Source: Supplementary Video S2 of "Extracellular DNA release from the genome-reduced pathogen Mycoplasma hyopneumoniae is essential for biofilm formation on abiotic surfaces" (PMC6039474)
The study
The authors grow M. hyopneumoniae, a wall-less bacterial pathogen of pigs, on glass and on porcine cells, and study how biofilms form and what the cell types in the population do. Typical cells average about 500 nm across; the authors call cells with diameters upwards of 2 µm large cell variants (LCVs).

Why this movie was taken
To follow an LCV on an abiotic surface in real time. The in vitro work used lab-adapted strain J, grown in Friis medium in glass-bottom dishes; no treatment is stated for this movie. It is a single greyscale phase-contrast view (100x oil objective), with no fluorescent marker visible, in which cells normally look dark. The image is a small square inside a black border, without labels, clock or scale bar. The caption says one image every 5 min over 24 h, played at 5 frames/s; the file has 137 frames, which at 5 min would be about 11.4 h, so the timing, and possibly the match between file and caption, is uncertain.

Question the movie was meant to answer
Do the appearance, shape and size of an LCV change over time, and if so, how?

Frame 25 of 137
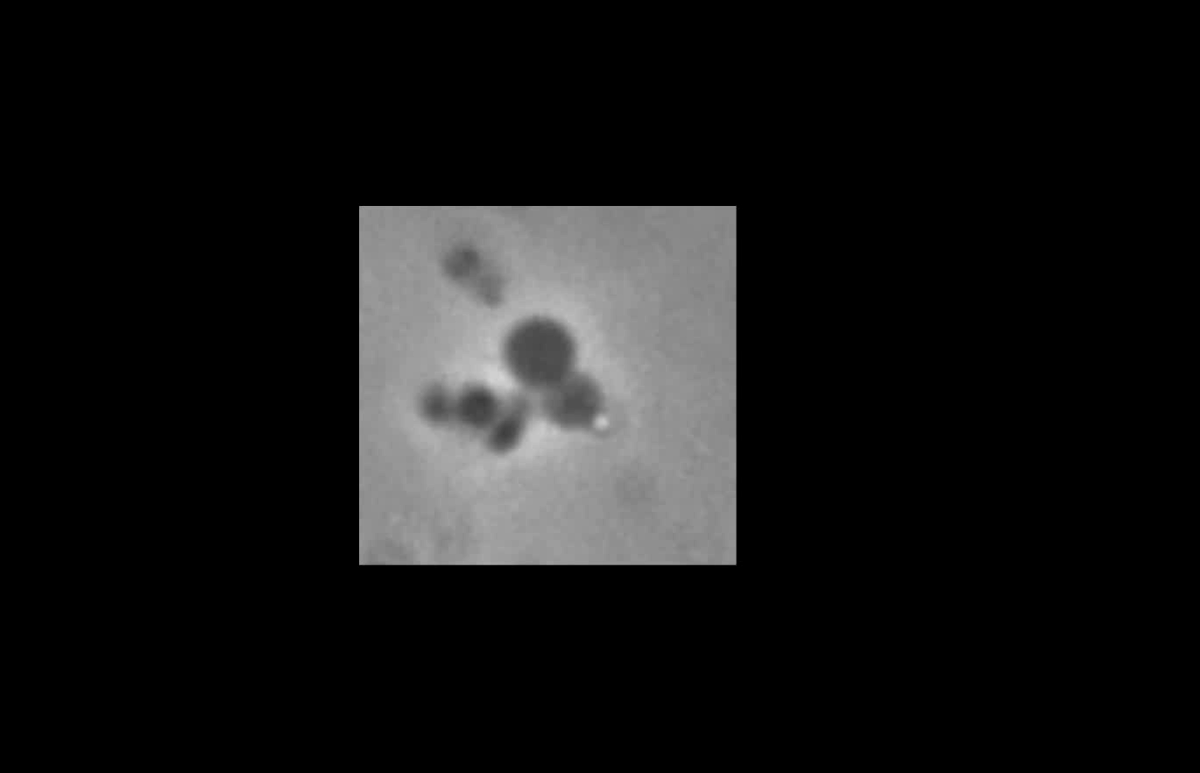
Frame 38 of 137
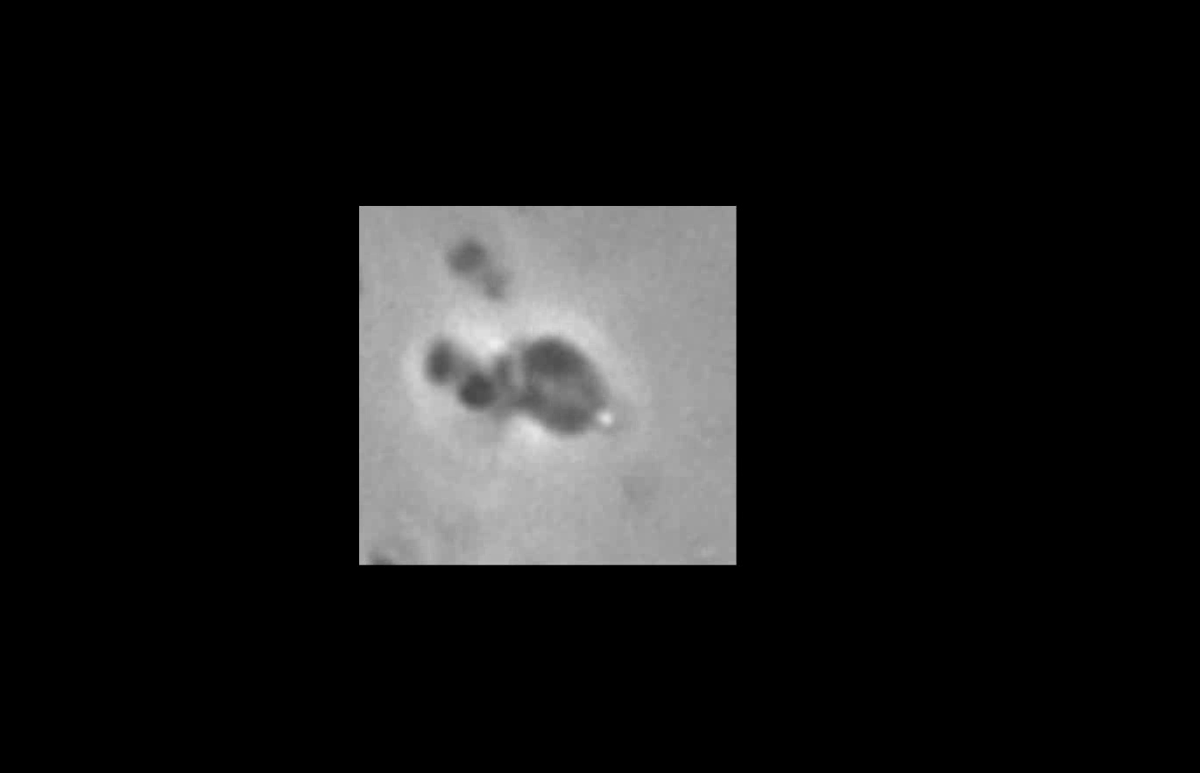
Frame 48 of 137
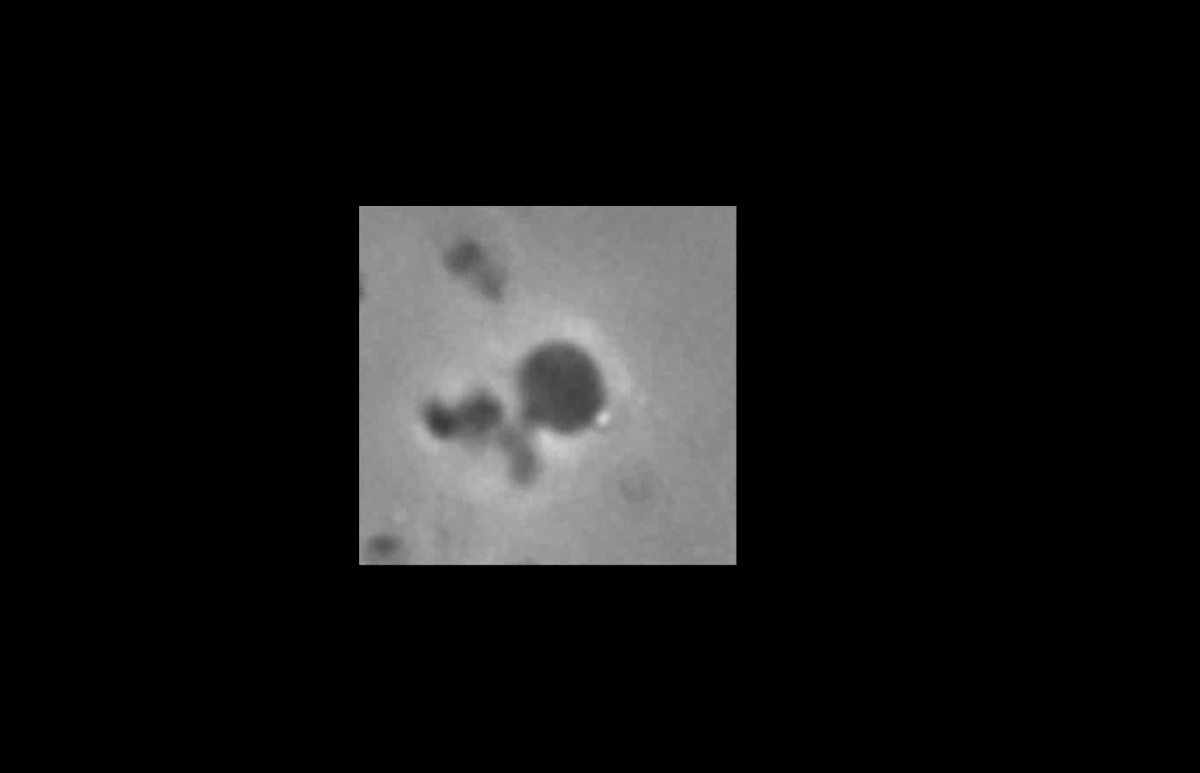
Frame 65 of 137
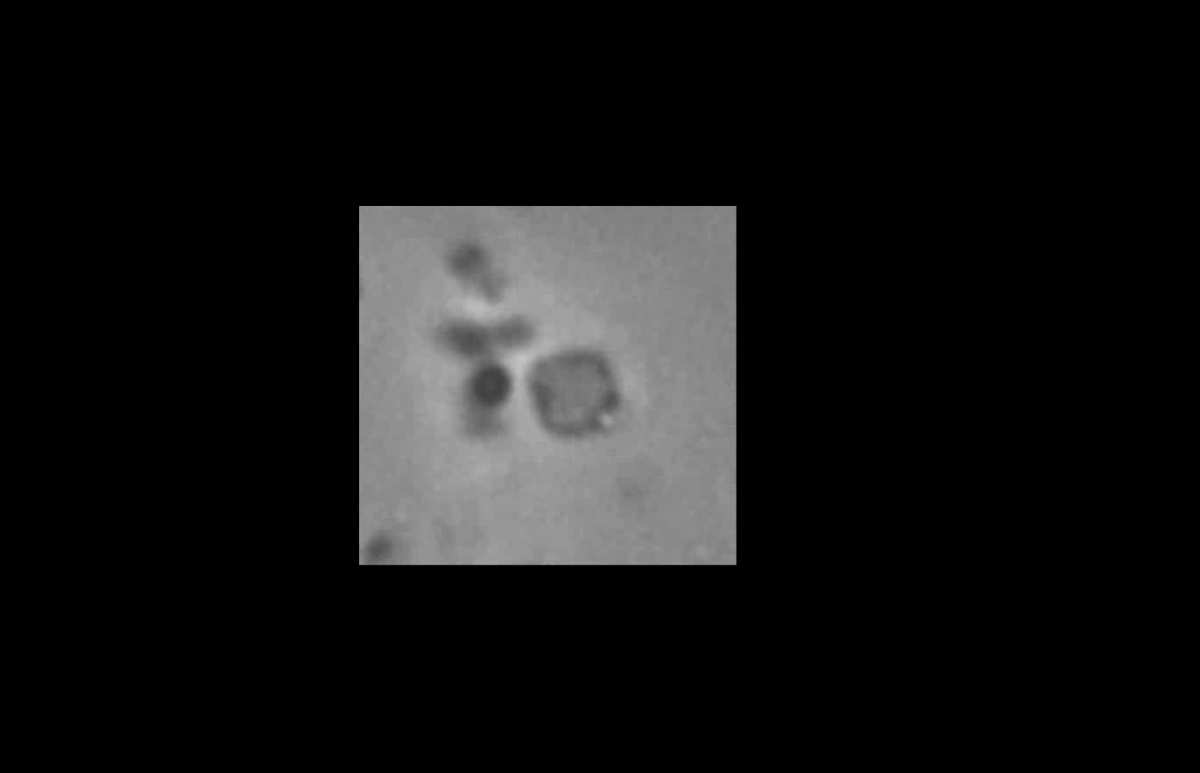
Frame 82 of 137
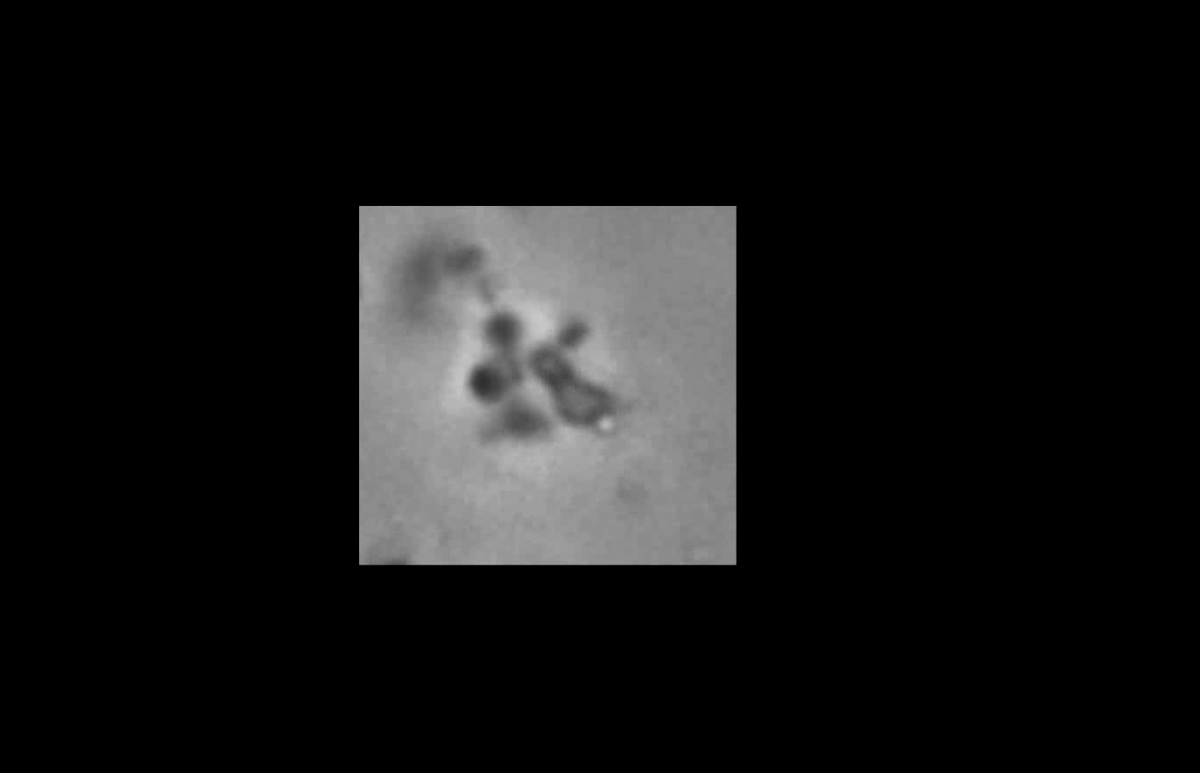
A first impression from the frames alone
The LCV loses most of its phase density in one frame interval at nearly unchanged width. Seen: a dense cell at frame 48 is a uniformly pale disc of similar size at frame 51, while the small cells beside it stay dark. The notes place the step between frames 50 and 51, with darkness falling by more than half. Known: loss of ribosome-rich cytoplasm turns phase-dark bacteria into pale ghosts. Inference: the membrane fails suddenly over the whole cell's contents instead of the cell fading through starvation, so ghost formation is an all-or-none event per cell. No tear or released cloud is visible. The step may be much faster than the frame interval.

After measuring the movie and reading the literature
Giant mycoplasma cell pales suddenly, keeping its width
An oversized mycoplasma cell loses about half its central darkness between two consecutive images without shrinking and then fades further; the source paper already reports this fast change to a see-through ghost.

What cannot be tested comes first. This movie has no dye, cytoplasmic marker or fast frames, so membrane failure and loss of contents are inferred, and starvation as a cause is untested.

What is seen is solid. The large cell turns pale in one frame interval: central darkness goes from 85 to 44.5 grey levels between frames 50 and 51, about 48%, and the whole-disc mean falls about 31%, while the fitted radius stays at 42-45 pixels. "More than half" is slightly too strong. It is the largest change in a fixed box over frames 1-134, although cell movement at frames 2-3 gives nearly as much. A static object keeps its sharpness and background barely moves, and the neighbouring cell stays dark. Contrary signs are small: the bead at the cell edge dims and blurs with the halo, and the reference slips by 4 levels.

The abrupt onset occurs in 2 of 3 followed cells. In S1 the centre goes from 52 to 28 in one frame and then to 8 by frame 111, and the ghost persists. In S3 the cell deforms and disappears between frames 236 and 237 without a ghost.

Membrane permeability is the best explanation, mainly because the paper shows one other LCV that excludes TOTO-1 while dark and fills with it as a ghost. The "all-or-none" claim is not supported: in 2 of 2 ghosting cells about half the central darkness remained after the first step and then declined. Paling alone is not proof of lysis, since this cell had a pale centre at frames 31-38 and became dark again.

I also tested whether emptying has two separate stages. S1 speaks against it: a single exponential fits within 2.6 levels. The main cell fits poorly because it holds a plateau for four frames, but its later fade correlates with a static reference (r = 0.60), so focus or drift may contribute. Two stages remain possible in one cell only.

The source paper states the finding: rapid dark-to-translucent conversion with compromised membranes, five minutes in the Fig. 6 legend, with matching panels, and the S2 legend names the conversion. The Fig. S4 image could not be opened; its legend was read. The nearest other opened paper shows sudden, shape-keeping E. coli ghosts and partial leakers under osmotic shock. What is left is quantification and graded fading in two cells. Overall: real, ordinary for this paper, already published.

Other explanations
1. Focus change or display rescaling as the cause of the 50-51 step (4%). For: bead sharpness fell and reference darkness slipped by 4 levels. Against: reference sharpness and background unchanged, neighbours dark, pale state lasts, and the same step in S1 with a steady reference.

2. Flattening or cupping (6%). For: the same cell had a pale centre in frames 31-38 and was dark again by 41-44; the S3 cell also paled and darkened again. So paling alone does not prove lysis. Against: round outline, constant radius and no recovery after frame 51.

3. Swelling and dilution without leakage (5%). For: S1 fitted radius rose from 20 to 22-24 px, though attached buds disturb the fit. Against: main-movie radius changed by only 1-2 px.

Within the best explanation, separate question: one continuous leak or two distinct stages. S1 is fitted well by a single exponential starting just after frame 105 (rate 0.64 per frame, residuals at most 2.6 levels), which speaks against two stages. The main cell is fitted poorly by it (residuals up to 15), because of its four-frame plateau, but focus or drift may shape its later fade. One continuous leak is the simpler account of S1.

Imaging damage as trigger: cannot tell; the authors report photolysis and phototoxicity.

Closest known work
PMC6039474 (source, opened): same event, rapid onset and membrane reading. Left as new: only the numbers, and the further fading after the first step in 2 of 2 ghosting cells.

PMC3869158 (opened, keyword passages): E. coli lacking mechanosensitive channels under hypo-osmotic shock. Most cells become sudden protein-depleted, cell-shaped ghosts that keep DNA; others lose GFP yet stay phase dark. Same: sudden ghosts with shape kept, and partial loss. Differs: walled cells, imposed shock, millisecond scale.

PMC4834629 (opened, keyword passages): P. aeruginosa round cells explode and release eDNA. Differs: no persistent ghost; closer to S3.

PMC10710452 (not opened; search abstract only): prophage-linked explosive lysis and eDNA in Burkholderia; more distant.

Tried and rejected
- Two-stage emptying as a general feature: narrowed after fitting. S1 is well described by a single exponential; only the main cell departs from it. My earlier probability was lowered.
- Focus or brightness jump at 50-51: not supported, with the bead and small reference changes noted as contrary.
- Ordinary frame noise: rejected, though cell movement gives nearly as large a change at frames 2-3.
- Released cloud: none seen in difference or stretched images. A dilute cloud gone within minutes would be missed.
- S3 as a third example: rejected.
- Literature searches found no closer case than the source paper; they cover only open titles and abstracts.

